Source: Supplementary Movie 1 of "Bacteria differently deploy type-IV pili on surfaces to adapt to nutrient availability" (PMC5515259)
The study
The authors film Pseudomonas aeruginosa on glass in flow cells and track both poles of single cells, to classify how bacteria move on a surface using type-IV pili and how this relates to nutrients. The cells are a flagella-deficient mutant (ΔfliM).

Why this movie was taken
It is one of a set of single-cell examples used for the classification. Top left is bright field, with no fluorescent marker; the yellow line is the tracked path of the cell's leading pole. Three graphs fill in over time: leading-pole velocity along the body axis (top right) and perpendicular to it (bottom left), both in µm/s with a red dashed line at zero, and tilt angle of the body relative to the surface in degrees (bottom right; 0 is flat, 90 upright). The time axes run from 0 to about 830 s over 166 frames, so about 5 s per frame (inferred). No scale bar; the medium for this movie is not stated.

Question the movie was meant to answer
How do the position, velocity and tilt of the tracked cell behave over time?

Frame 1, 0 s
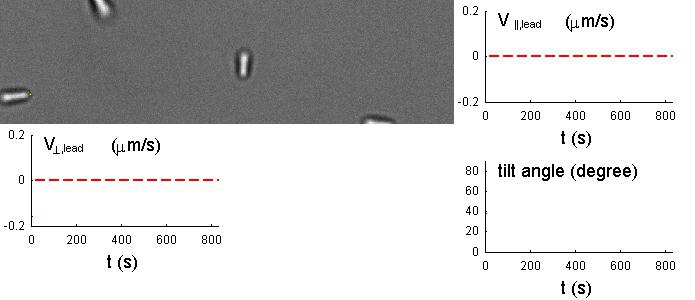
These Pseudomonas aeruginosa cells are rods settled on glass under liquid, and without FliM, part of the flagellar motor's switch complex, they cannot swim or spin on a flagellum. Active movement therefore has to come mainly from type-IV pili: thin polar filaments of PilA that, as known from other work, the PilB ATPase extends and PilT retracts after the tip has stuck to the surface, winching the body forward. Pili are far too thin to see in bright field, so their work must be read from how the poles move. Steady pulling by pili at one pole should carry a flat cell along its long axis; pili pulling unevenly or letting go should swing the pole sideways; and a cell held by one end can stand up. The velocities along and across the body and the tilt angle separate these cases.

At the start, the tracked cell, at the left edge of the field, lies with its long profile in view, so it is probably close to flat, and its leading pole, marked by the first track point, faces the open glass. Three other cells lie well apart from it, so contact or crowding should not steer it at first. No path or measurements exist yet, so whether its pili are active is still unknown.

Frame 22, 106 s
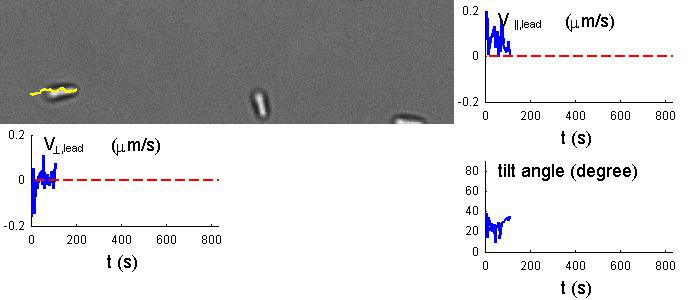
The tracked cell is crawling with one pole leading, the pattern expected when type-IV pili at that pole repeatedly extend, stick and retract. The pole has advanced a little over one body length at a fairly even 0.04–0.05 µm/s, with no sign of reversal. Passive flow is unlikely to explain this, because the neighbours travel in different directions, each roughly along its own long axis.

The pull is not perfectly straight: small sideways steps to either side make the path wavy without turning the cell far. Several pili attached at different angles, pulling and letting go in turn, would do this, though single retractions are not resolved at about 5 s per frame.

The trailing end looks brighter than the tapered leading end, so it probably sits a little off the glass. In a published model, retraction pulls the leading pole down and forces the trailing pole up (PMC11125545), so a front-pulled cell should ride tail-high. The plotted curves cannot be read against this stretch: speed and tilt fit the picture only if the curves are moved about 175 s later, so the values drawn so far belong to later movement.

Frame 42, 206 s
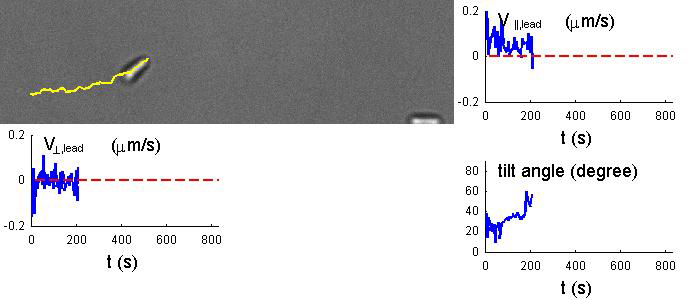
The tracked cell pulls harder with the same pole ahead: it advances a little over two body lengths and speeds up from about 0.05 to 0.09 µm/s, while its heading changes. Between about 156 and 171 s the leading pole swings aside, leaving a kink in the path, and the body then follows the new direction. No other cell is close enough to deflect it, so this is probably a shift in which pili carry the load: some let go while others pull to one side.

Right after the kink the rod briefly looks shorter and broader, most clearly at 176 s, then lies out at full length again by 181 s. The tail probably lifts as the front is pulled round, then drops, while the leading pole surges about 0.16 µm/s in the same 5 s. A surge as the body comes down suggests that a load holding the cell back has just let go, though this is a guess.

Allowing for the offset of the curves, tilt from 176 s onward is about 20–38°, so the cell is low again and still moving quickly. Lifting the tail clearly did not stop the pull.

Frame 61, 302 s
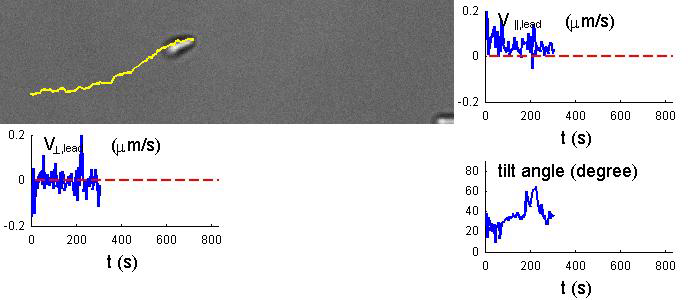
The tracked cell keeps crawling with the same pole in front, covering about one and a third more body lengths at a slower 0.05–0.06 µm/s along its path.

At about 226–231 s its rear swings across the path, and by 236 s the body lies on a new, shallower heading. The leading pole moves only about 0.4 µm in that step, so the swing is mostly at the tail. The curves, read with their offset of about 175 s, give a sideways jerk of about 0.1 µm/s just before it. In other work on crawling P. aeruginosa, pole movements faster than 0.09 µm/s were scored as "slingshots" (PMC4263163), and such snaps with body rotation are interpreted as one taut pilus letting go while others hold (PMC11125545). That is a likely cause here, though 5 s sampling cannot prove it.

Tilt read the same way is low around the swing, mostly 10–30°, then rises to about 35° by 302 s, so the cell did not need to stand up in order to turn. From about 287 s the leading pole bends further to the same side and the rear cuts inside its path, so the trailing end is probably only loosely held.

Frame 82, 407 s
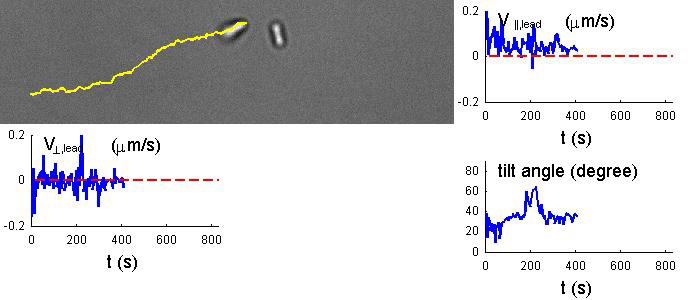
The tracked cell rears up on its leading pole without stopping, while the same pole carries it a little over one and a half body lengths at 0.04–0.06 µm/s. From about 357 s its outline shortens and broadens, and by 387–397 s the tail stands well off the glass: the outline is about a sixth shorter than before. The tilt curve, read with its offset of about 175 s, agrees, rising from 33–40° to 50–65° over this stretch. Pili retracting at the front can lever the tail up in this way (PMC11125545), and only the leading pole then needs to be held.

The pull becomes jerky at the height of the lift. On the offset curves, forward velocity dips below zero at about 385 s, then rebounds above 0.1 µm/s. Sideways velocity reaches about 0.2 µm/s near 400 s, the largest jerk so far. Between 397 and 402 s the rod suddenly lies out longer and swings back toward its path, as expected if a taut pilus lets go and the tail drops. Before this, the path runs nearly straight although the body lies at an angle to it, so the tail was already being carried rather than pulling.

A second cell enters by about 390 s and moves along its own axis at nearly 0.2 µm/s, about three times faster, crossing just ahead. Contact has not happened.

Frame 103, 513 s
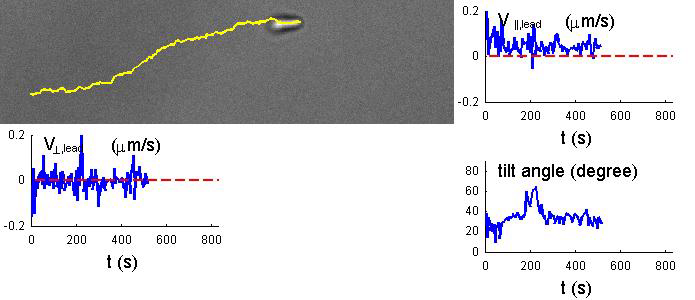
The tracked cell settles lower after its lift and crawls on with the same pole in front, covering about one and a half body lengths. The tail comes down gradually: on the offset curve tilt falls from about 50° to 35–40° by 425 s, then stays mostly at 30–40°, and by about 440 s the outline has regained its length.

The front first slows to about 0.035 µm/s near 447 s, then speeds up to about 0.075 µm/s near 487 s, without any reversal. Probably the number of leading pili sharing the load falls and recovers.

The rear lags to one side of the path until 423 s, lines up by 443 s, and swings out again by 478 s. The pole then cuts to the other side, with a sideways jerk of about 0.1 µm/s near 475 s, and the body realigns by 493 s. The tail follows the front late each time, as expected of an end that is loosely held.

The neighbour passes without visible contact. It goes from flat to nearly end-on within 5 s at 443 s, lies down again by 463 s, and then leaves, probably by holding on at one pole. This is a fuller lift than the tracked cell has shown.

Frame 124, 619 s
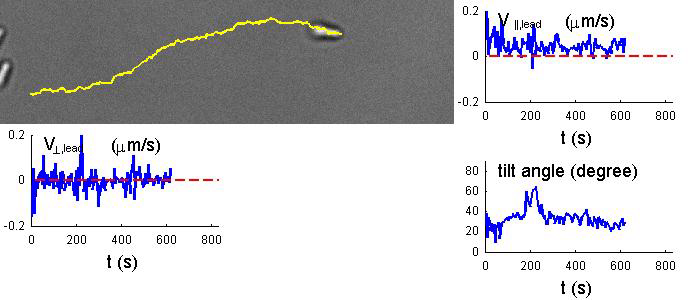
The tracked cell keeps crawling with the same pole in front, covering a little over one body length, its slowest stretch since the start, and turns gradually. From about 528 s the leading pole bears steadily to one side; the body turns part of the way with it and lags, lying close to the new path only by 604–619 s. No large sideways jerk accompanies this turn: sideways velocity on the offset curve stays within about 0.06 µm/s. A slingshot-like snap is therefore not needed; probably slightly more of the pull comes from pili attached on the inner side of the curve.

Forward speed stays near 0.035 µm/s through most of the turn, then rises to about 0.055 µm/s as the body comes into line. The cell may lose some of its pull to the turn while its axis and its path disagree, or simply have fewer attached pili then.

The outline is slightly shorter and broader at about 528–553 s and longer afterwards, so the tail probably lifts a little and then lowers. The offset tilt curve shows only a small change, within about 27–39°, so this is a weak lift.

Two other cells enter behind it, too distant to explain the turn by contact.

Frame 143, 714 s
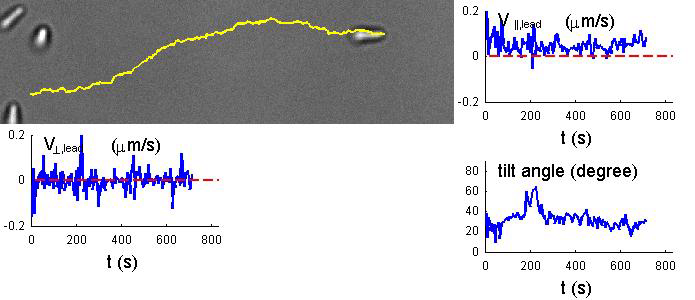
The tracked cell keeps pulling itself forward with the same pole, covering a little over one body length, while its tail whips from side to side. By 634 s the rear has swung across the path, between 638 and 643 s it flips back to the other side, and by 668 s the body is nearly aligned again. The leading pole barely leaves its course, so it acts as the pivot. The offset curve shows sideways velocity of about 0.1 µm/s one way near 628–633 s, then about 0.08 µm/s the other way 5 s later. Probably a pilus release at the front jolts the body, and the loosely held rear swings freely.

Forward movement continues through the first swings, pauses for about 5 s near 653 s with the tail still off to one side, then resumes. After about 690 s it fades to 0.02–0.03 µm/s, and the cell is nearly stalled by 714 s. The leading pili have probably lost much of their net pull, although the cell lies in line with its path.

The outline is longer from about 628 s than in the slow turn before it. The offset tilt curve falls only from about 40° to 25–35°, so a lower tail and growth may both contribute.

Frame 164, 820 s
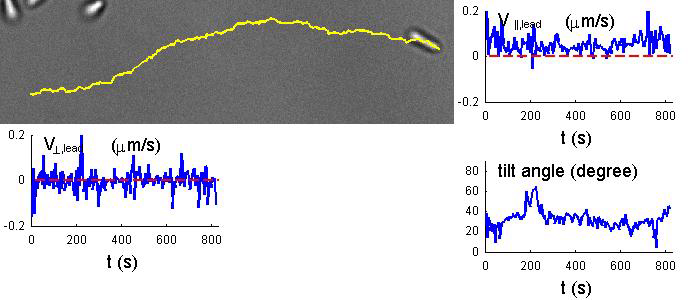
The tracked cell first stalls, then pulls forward again with the same pole, covering about one and a half body lengths. The leading pole stands still until about 724 s, with the body at a slight angle to its path. It then restarts and reaches about 0.065 µm/s by 780 s. The same pole stalls and restarts, so the pili there probably detached or stopped retracting and then re-engaged, with no handover to the other pole.

As it restarts, the leading pole steps sideways between about 729 and 744 s and the body follows with only a small turn. A larger change comes at 800–820 s: the pole cuts aside, with a jerk of about 0.12 µm/s near 805 s on the offset curve, and by 820 s the front has swung one way and the rear the other, turning the body by about 20°. A taut pilus letting go at the front could do this if the rear is loosely held.

The outline stays long until about 795 s, longer than early in the record, so the cell has probably grown a little or lies lower. It is slightly shorter at 800–810 s, when the offset tilt curve briefly rises to about 37° before falling to about 20°. The tail may lift for a moment before the turn.

So far the leading pole has never switched, so pulling stays polarized while heading and tilt vary.

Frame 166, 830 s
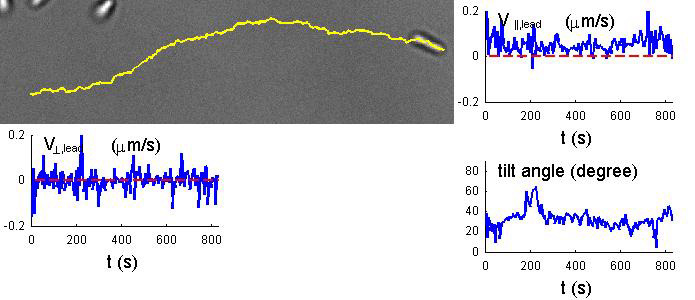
The tracked cell settles onto its new heading rather than swinging back, as expected if the leading pili have taken up the load again after the jerk at 820 s. The same pole advances by about a tenth of a body length, at roughly 0.04 µm/s, with the body lying along the new direction. This is slower than just before the turn, but it is not a stop, and the offset curves likewise give forward velocity of about 0.05 µm/s with almost no sideways motion.

The offset tilt curve is low here, below about 20°, yet the outline is no longer than before the turn, so the exact angle is uncertain. Across the whole record, one pole persistently leads a crawling cell, and shifts of load or releases at that pole, rather than reversals, do most of the steering.

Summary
The flagella-deficient *P. aeruginosa* cell crawls with one pole always in front. Type-IV pili probably drive this by extending, sticking and retracting at that pole, though the pili themselves are not visible. Over 830 s the cell advances about 12 body lengths, mostly at 0.03–0.09 µm/s, fastest at about 150–190 s. Net pull weakens near 385 s, 653 s and 714–724 s, and each time the same pole recovers.

The tail is usually a little off the glass and swings freely: across the path at 226–231 s and from side to side at 634–668 s. The cell briefly shortens at 176 s, then rears up at about 357–400 s and drops back by 402 s, without stopping its advance. Steering is partly abrupt (kinks at 156–171, 226–236 and 800–820 s), probably from uneven pulling or a taut pilus letting go, and partly gradual (about 528–619 s).

The plotted curves run about 175 s (35 frames) ahead of the picture: pole speed and body outline match them only with that shift. The values below are assigned to picture time with this offset.

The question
The leading pole follows a wavy but persistent path. Velocity along the body is almost always positive, with bursts to about 0.15 µm/s and one clear negative dip near 385 s. Sideways velocity fluctuates around zero, with jerks of about 0.1 µm/s to both sides and one of about 0.2 µm/s near 400 s. Tilt is mostly 20–40°, with one sustained high episode, 50–65° at about 357–407 s, when the outline visibly shortens (frame at 397 s). The cell never stays upright. A companion crawler attached at both poles keeps its tilt below about 20°, and one that stands and walks holds near 80°, so this cell fits crawling attached by one pole, with the tail raised.

The movie answers clearly for position. For velocity and tilt it answers well only once the offset is allowed for. The curves' last 175 s, including a spike to 0.2 µm/s and a tilt dip to 5°, have no matching picture. It cannot show how nutrients affect this behaviour.

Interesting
1. One pole leads for the whole record, despite stalls and sharp turns. Pilus activity may be stably polarized; in other work, PilG promotes persistent forward twitching and PilH promotes reversals (PMC10519157). I am confident of the persistence, less so of the cause. Test: label pilin and PilB fluorescently during crawling, and compare mutants lacking PilG or PilH.

2. Forward speed does not follow tilt: the plotted speed and tilt, which share one clock, are uncorrelated, and the cell advances while reared at 50–65°. Traction may depend on the attachment of leading pili rather than body contact. Confidence is moderate. Test: measure posture by three-dimensional imaging while labelling pili.

3. A neighbour moves about three times faster at 392–438 s, stands nearly end-on within 5 s at 443 s and lies down by 463 s. Cells on the same glass may differ in pilus number or adhesion, but this is one cell, and flow may contribute. Test: track many cells with labelled pili at varied flow, with a *pilA* mutant as control.

